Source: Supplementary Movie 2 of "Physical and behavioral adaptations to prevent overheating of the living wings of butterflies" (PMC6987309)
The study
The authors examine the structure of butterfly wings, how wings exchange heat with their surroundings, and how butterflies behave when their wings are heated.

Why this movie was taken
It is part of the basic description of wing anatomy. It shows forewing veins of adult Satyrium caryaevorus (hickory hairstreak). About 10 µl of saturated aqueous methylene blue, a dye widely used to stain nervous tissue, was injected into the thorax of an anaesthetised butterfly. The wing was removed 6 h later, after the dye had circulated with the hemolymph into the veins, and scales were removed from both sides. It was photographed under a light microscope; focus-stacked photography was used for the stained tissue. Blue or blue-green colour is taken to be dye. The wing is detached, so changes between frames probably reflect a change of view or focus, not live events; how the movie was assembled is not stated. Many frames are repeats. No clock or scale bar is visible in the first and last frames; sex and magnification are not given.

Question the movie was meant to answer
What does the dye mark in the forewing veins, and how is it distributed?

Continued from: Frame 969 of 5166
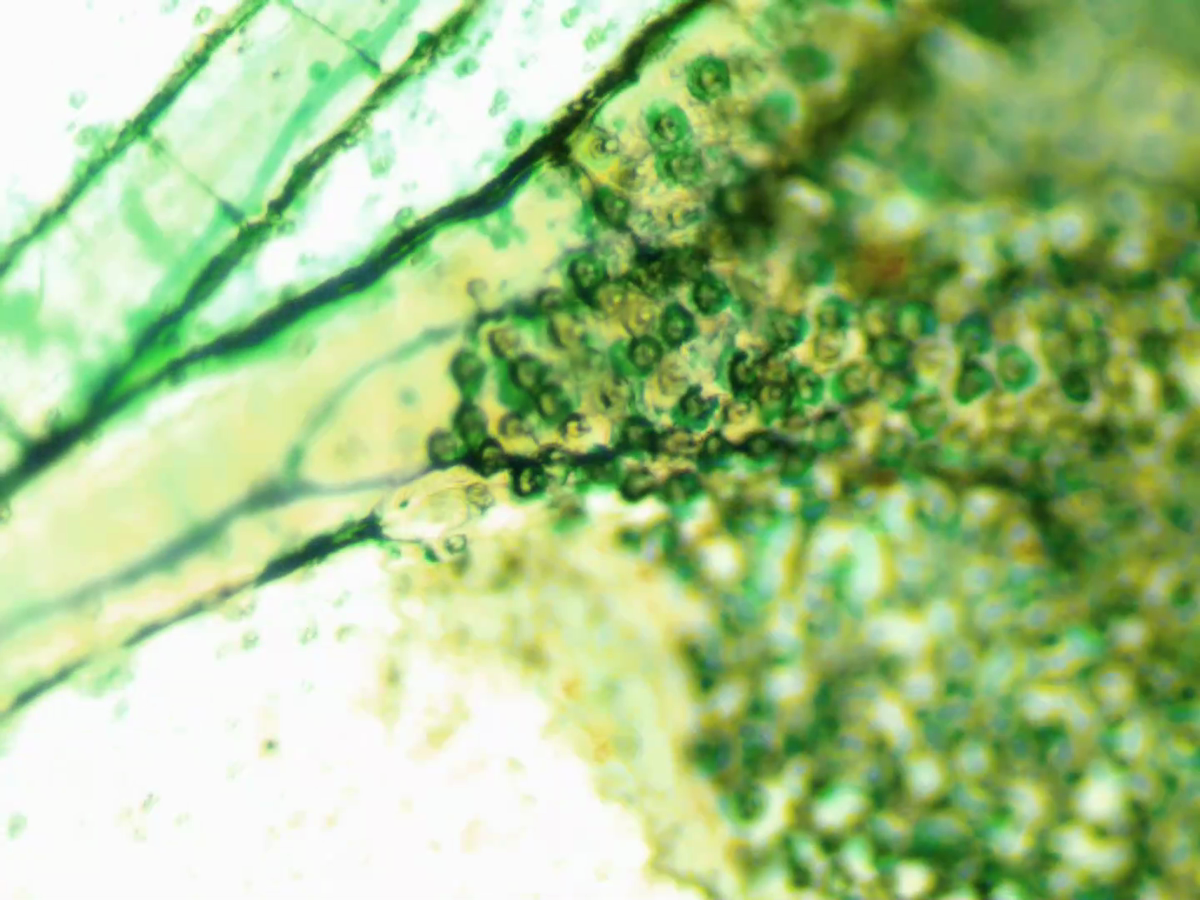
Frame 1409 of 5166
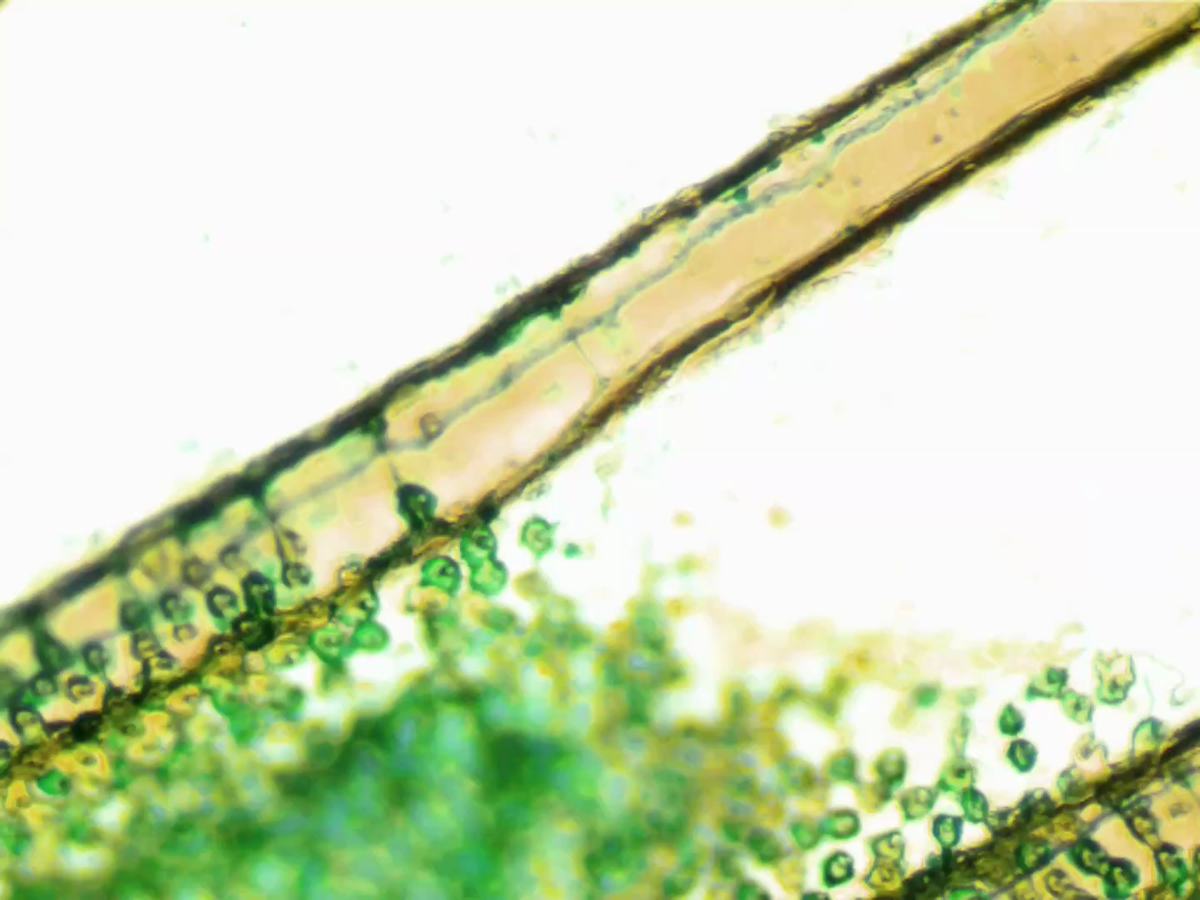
The probable nerve outlasts the scent pad: past the pad's far edge, a pale, dyed cord with short side twigs runs along the vein nearer one wall. On the way, dark lines lay lengthwise among the sockets in both of the veins now followed through the pad, so the daughter cords seen at its near edge probably run through in these veins, perhaps giving the pad branches. A trachea could follow the same course. One fine line crosses from near the cord to a strongly dyed, socket-like body by the opposite wall. This may be a sensory cell and its axon, or a stained scale socket beside a cuticular fold. Dark dyed flecks along the wall nearer the cord could be epidermis or trapped hemolymph.

The pad's crowded sockets span two diverging veins and the membrane between them. Dye is densest in an elongated patch of membrane near the pad's far end. Small rounded sockets and the tissue around them stayed strongly dyed when this patch was in sharp focus, so blur did not create it; metabolically active secretory tissue with good hemolymph supply would fit, though crowding or thickness may add to it. Membrane beyond shows little dye, but overexposure could hide faint stain.

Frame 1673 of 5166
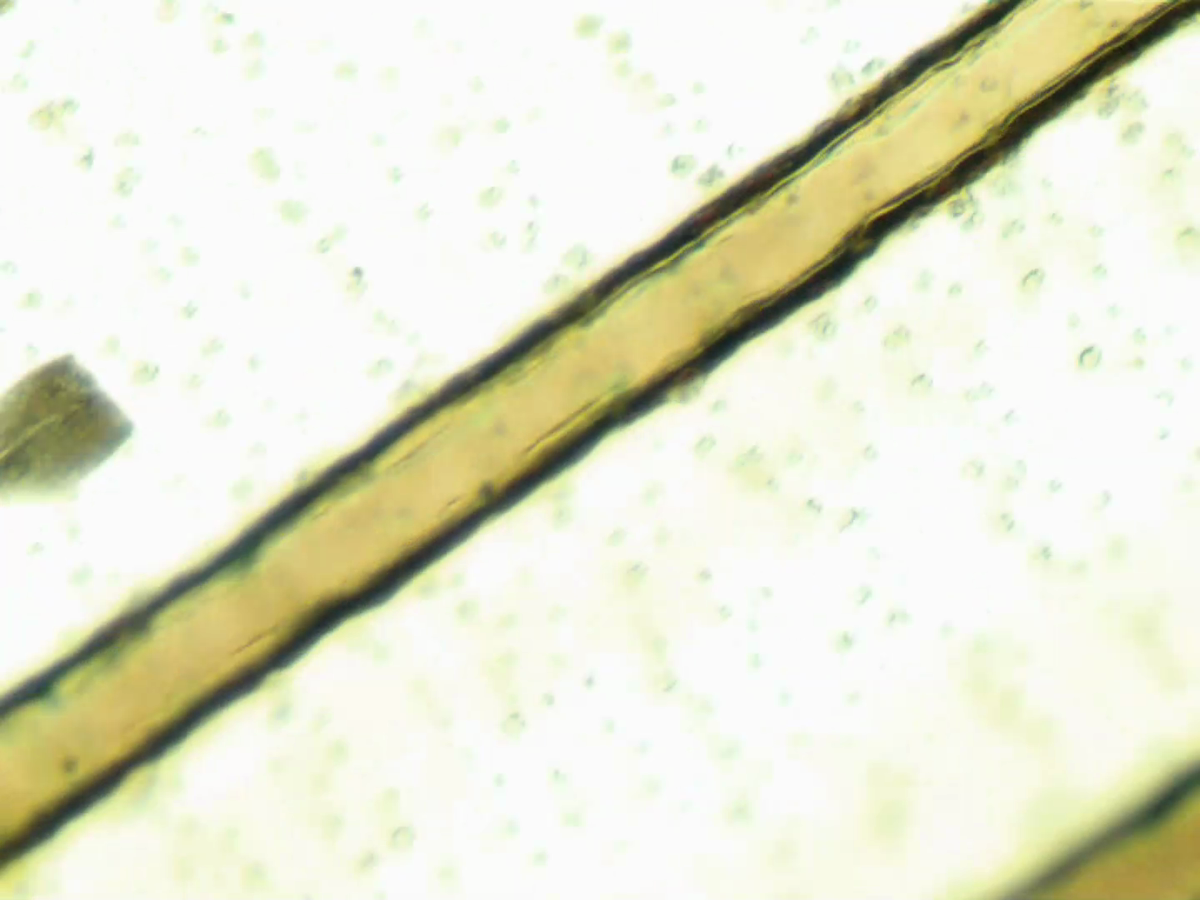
The probable sensory nerve continues well beyond the scent pad, hugging one wall of the vein and crossing toward mid-lumen before thinning outward. A fine dyed twig leads from it to a compact, strongly dyed body alone in the lumen. This fits a sensory neuron, perhaps of a campaniform sensillum, sending its axon into the nerve, though no dome or bristle is resolved. In a hawkmoth, such sensilla away from the wing base usually sit on veins singly or in pairs (PMC11074993). Other dyed bodies lie farther along, some at the opposite wall, where the cord is faint. Successive axons joining a nerve that thickens toward the thorax would explain this pattern.

The cord is barely visible now, but the attached scale and wall spot suggest the view has returned to a stretch where it was clear at another focus. Loss of the line here is therefore a matter of focus, not the nerve's end.

The flanking membrane carries ordinary, sparse scale sockets in rows and none of the heavy dye seen in the pad, so strong uptake is not typical of scale-bearing membrane; overexposure would hide a faint stain.

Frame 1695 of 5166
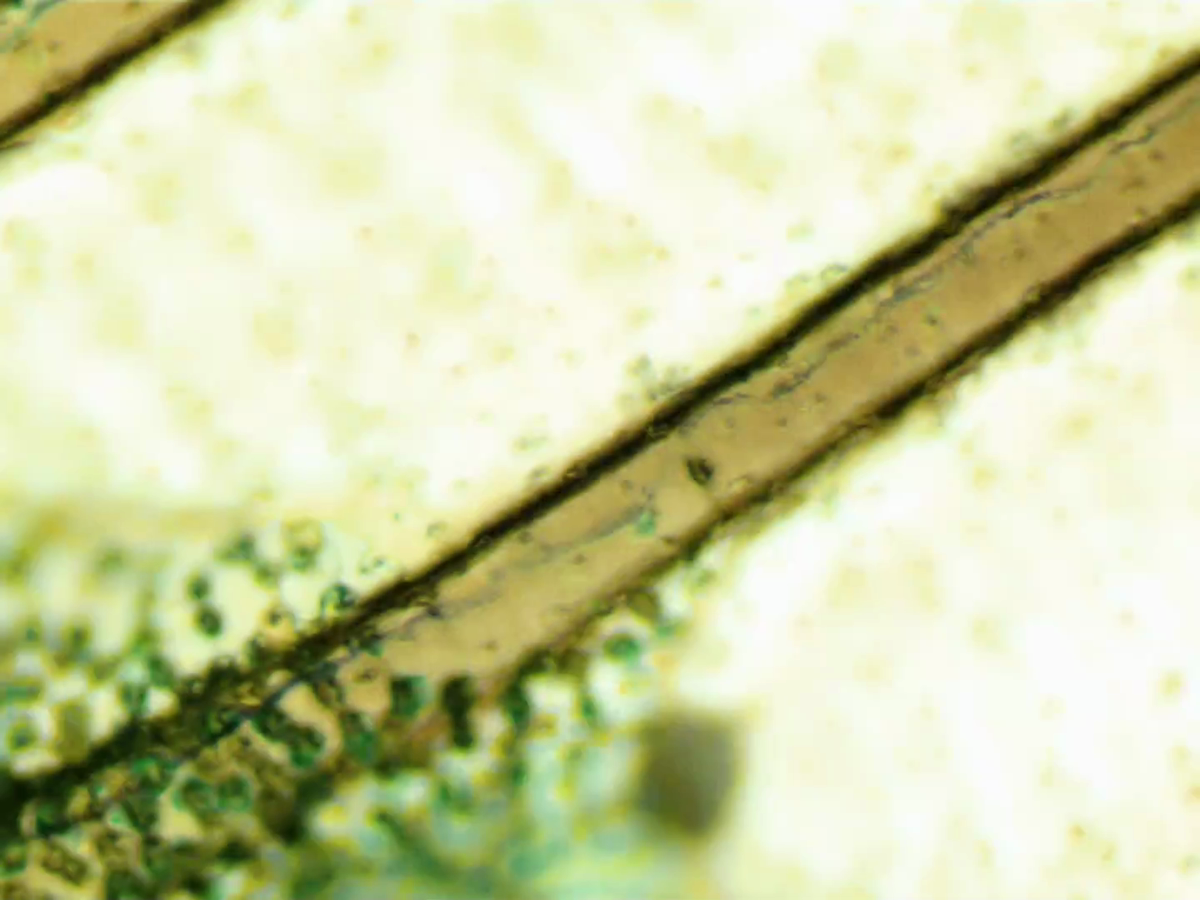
A vein carries its own dyed cord, probably a nerve, out of the scent pad's far edge. The view has crossed from the vein at frame 1673 to the next one, which has pad tissue on both sides as it leaves, so it runs through the pad rather than along its border. Dyed cords beyond the pad in both veins support the reading that nerves pass the pad and serve the outer wing, perhaps branching to it on the way.

One strand leaves among the sockets and slants across the lumen to a strongly dyed body, as a sensory axon would to its cell body. A second, beaded strand begins nearer the opposite wall and runs outward. They may join where the dark wall hides the link. The darker oval body nearby could be a sensillum or just a scale socket.

Dye stays strong around the pad's sockets but drops sharply at its margin, again suggesting special uptake there, although the outer membrane is blurred and partly overexposed.

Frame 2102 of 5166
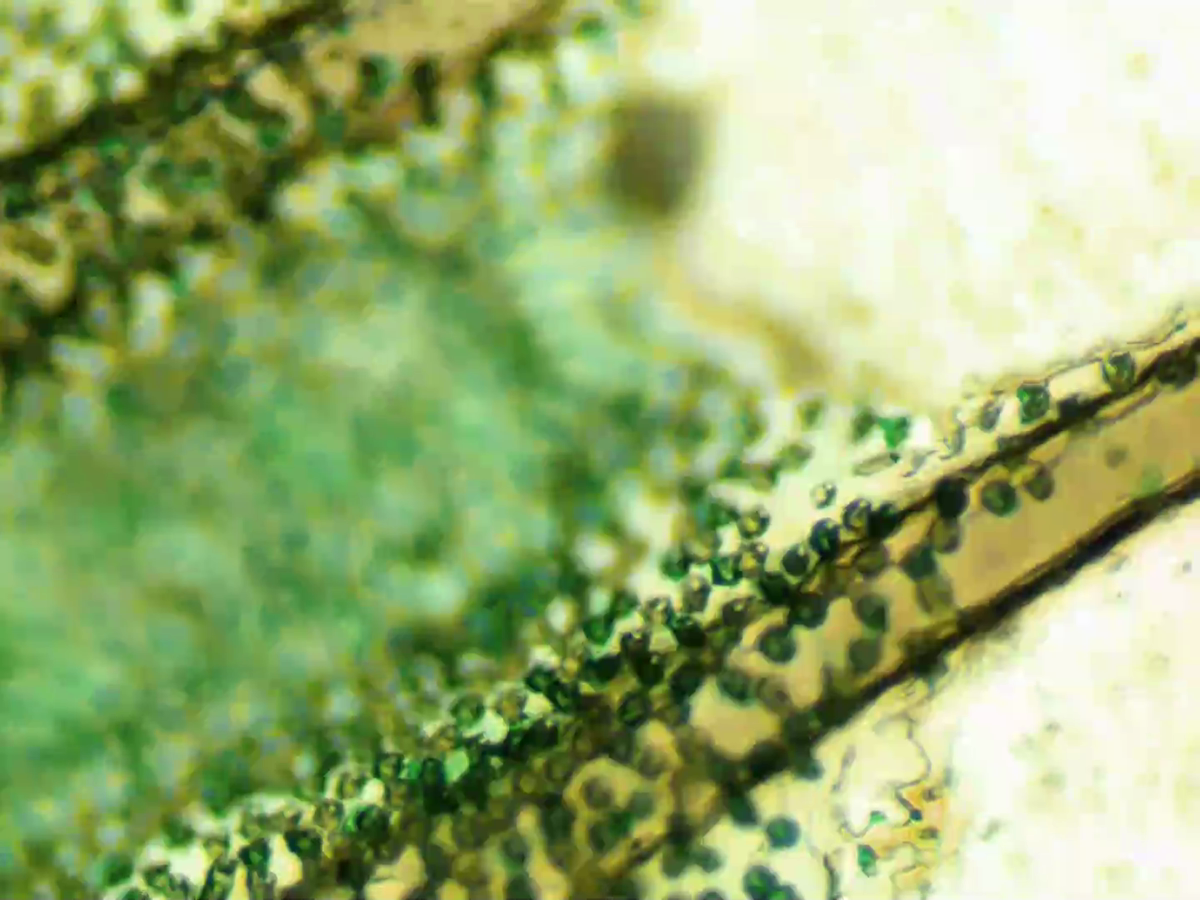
Hemolymph carried dye farther out along this vein than the visible nerve extends. Beyond the pad, the beaded strand continues as a firm dyed cord, probably the sensory nerve. It crosses the lumen, passes a strongly dyed body that may be a sensory cell, then pales and is lost. Granular dye lines first the wall opposite the cord, then, farther out, the cord's own side, continuing where no cord is evident. It is probably wall epidermis or hemolymph residue. Failed delivery alone therefore explains the cord's loss poorly here; axons thinning outward fits better, though focus and brighter exposure could hide a fine nerve.

The view has since jumped back to the pad's far edge, one vein farther across: the vein just followed lies on one side of heavily dyed membrane, and a third vein leaves the pad on the other. Crowded, dyed sockets overlie this third vein too, and the dye falls sharply beyond the pad. That supports special uptake by the probable scent tissue, perhaps living secretory cells, although blur prevents resolving them. No nerve is visible among these sockets.

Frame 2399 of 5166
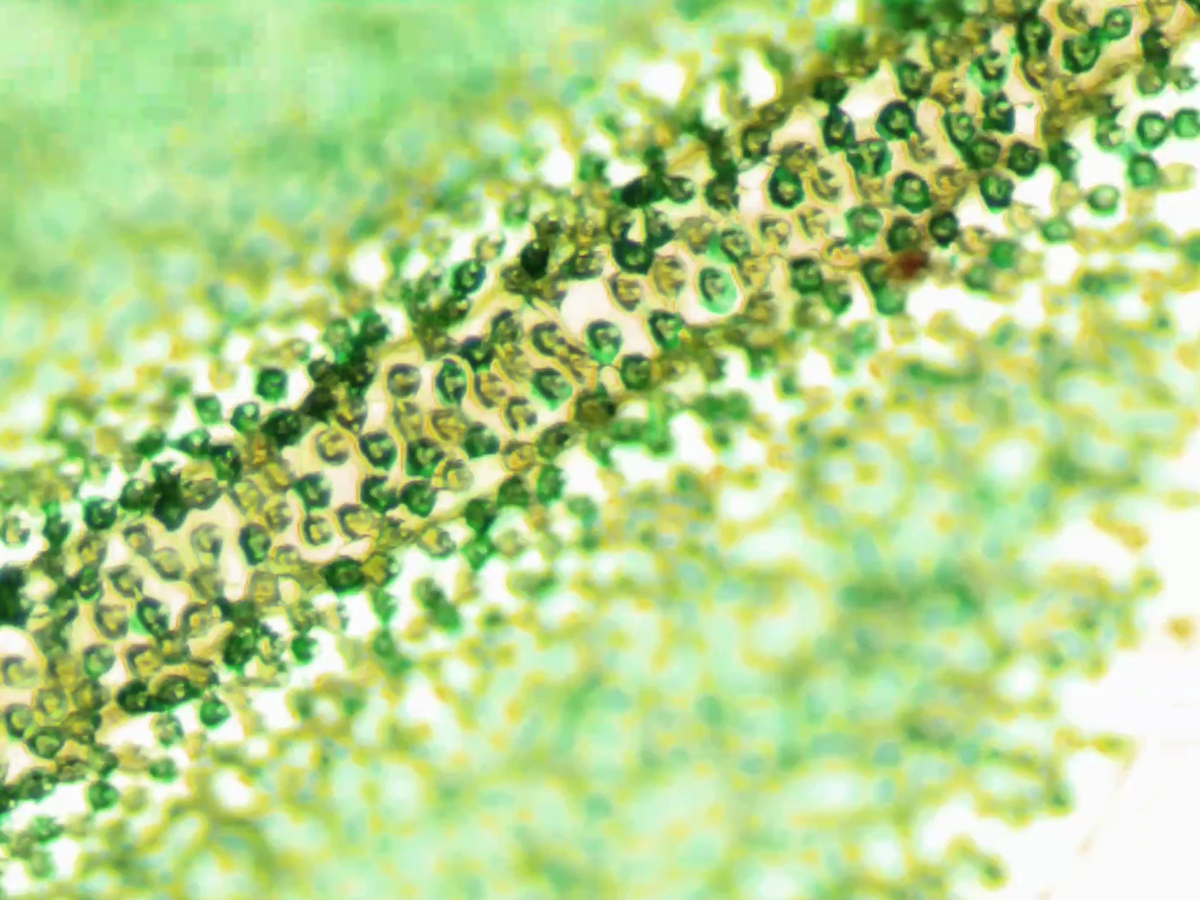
Inside the scent pad a hemolymph vein forks. Starting again from the pad's near end, the view follows a socket-covered vein to where it divides; one daughter keeps toward the pad's outer edge, and the other, now followed, crosses the interior with strongly dyed membrane along both sides. Films of living hickory hairstreaks from the same study map this fork in the scent pad and show hemolymph seeping from such veins into the pad membrane. That makes this a male's scent pad and gives its widespread dye a delivery route, though no exit path is resolved here. Eumaeine scent pads are described as pockets between the wing membranes with secretory cells (PMC8113907), tissue that would need such a supply.

Sockets over the vein differ sharply: many have dark, dyed rims, while immediate neighbours stay pale amber. Patchy delivery explains this poorly at such short range. Dyed rims may surround living cells and pale ones empty sockets; alternatively, they may belong to different scale types or to opposite wing surfaces, since both were stripped. Nuclei or gland cells are not resolved.

No nerve cord shows here, but the crowded sockets could hide one, so pad innervation remains open. The changes reflect travel over fixed tissue.

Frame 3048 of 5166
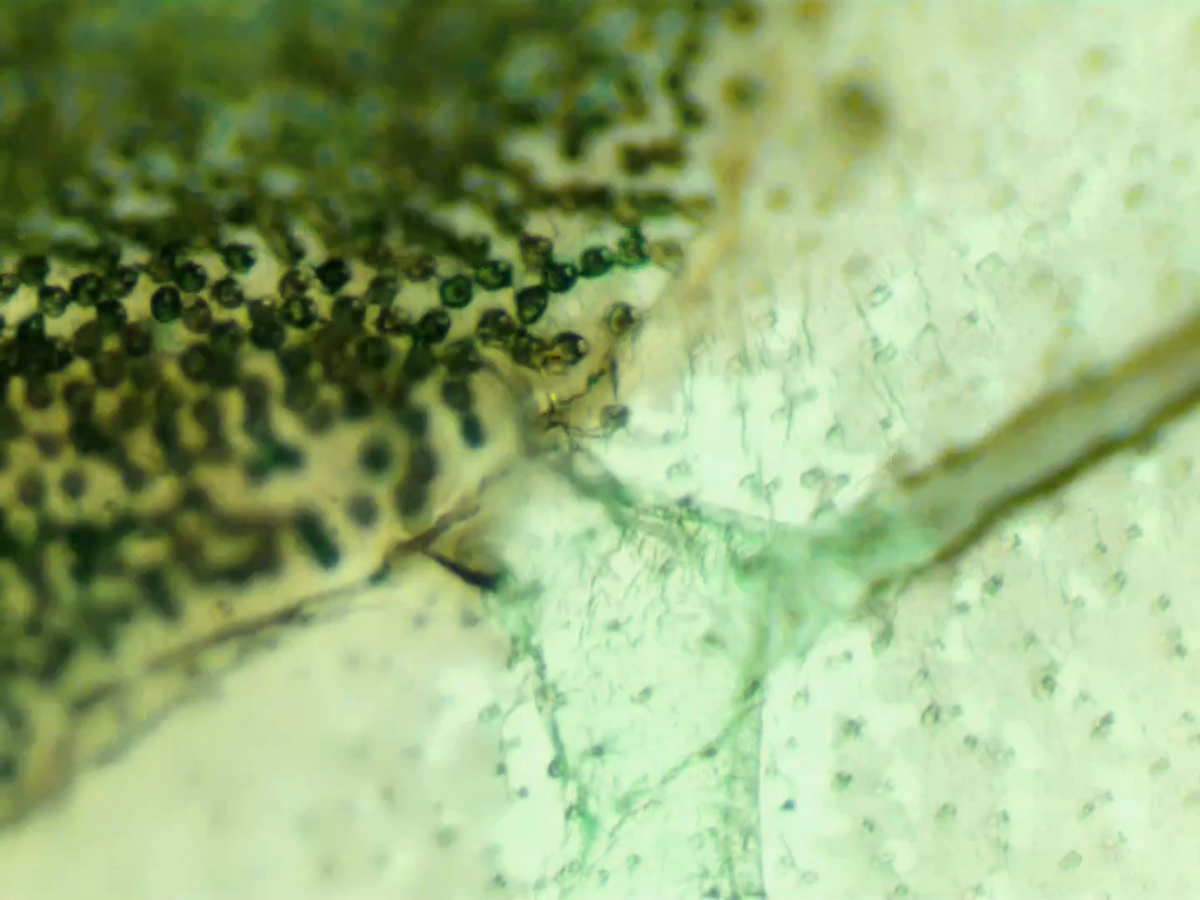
The veins meet just outside the scent pad, at its outer rear corner. A dark-walled vein loses its thick walls there and opens into a paler, dyed junction. One arm reaches the pad's corner, and another turns away along a wedge of dyed tissue. In the living hickory hairstreaks filmed for this study, hemolymph leaves the pad at this corner; in a related hairstreak, Parrhasius m-album, a pulsating wing heart was marked at a junction of the same form. The pale, dye-rich junction may therefore be the pad's drain and the site of a wing heart, although a detached wing cannot show beating and no muscle is resolved. Soft, weakly hardened walls would suit a pumping site. Strong dye here also means staining does not fall sharply along the pad's whole edge.

On the way, a thin cord, probably the nerve, emerged from among the pad's sockets and wound outward along one daughter of the pad's internal fork, supporting passage through the pad. Farther out, granular dye again lined a wall, probably epidermis rather than nerve. The view then returned to the fork and followed the other daughter to this corner. A fine strand in the wedge could be nerve, trachea or a fold. The view moved, not the tissue.

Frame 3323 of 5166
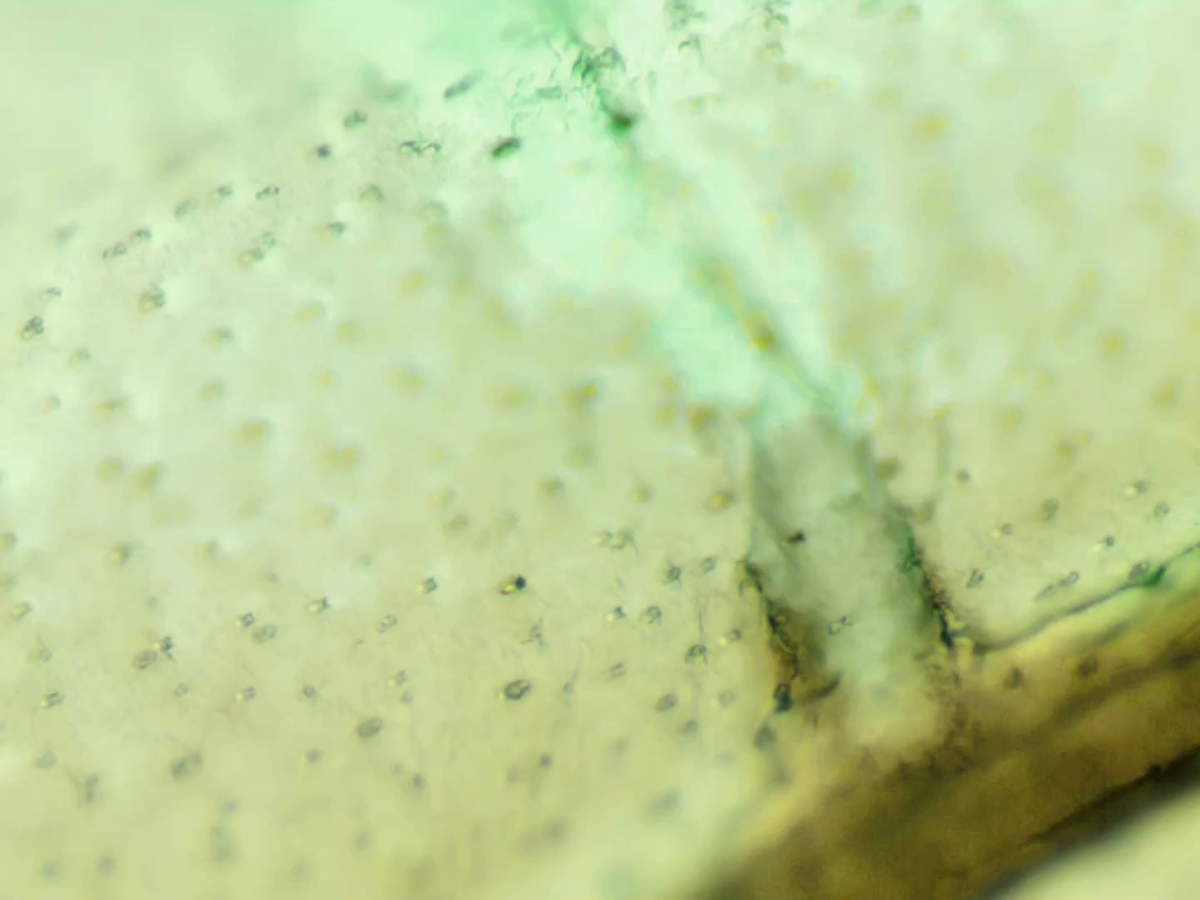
A soft, dye-rich channel bridges two veins. From the junction at the scent pad's corner, the view follows what is probably the turning arm: a pale, heavily dyed channel with a darker line along one edge narrows into a short dark-walled stub that meets a thick amber vein. The vein plan drawn for living hickory hairstreaks in this study has a cross-vein running from this corner to the next vein behind, so the dyed wedge is more likely a broad, thin-walled channel than stained membrane. It could carry hemolymph drained from the pad into the thick vein, though an open lumen is not resolved. Weakly hardened walls could also let the wing flex here.

Dye is much weaker in the stub, perhaps because tissue there took up less or pigmented cuticle hides it. A dyed strand along the amber vein's margin could be nerve or epidermis.

Earlier, the vein leading outward from the junction held a thin line near one wall, with fine side lines, fading outward. Its lack of clear dye leaves trachea as likely as nerve.

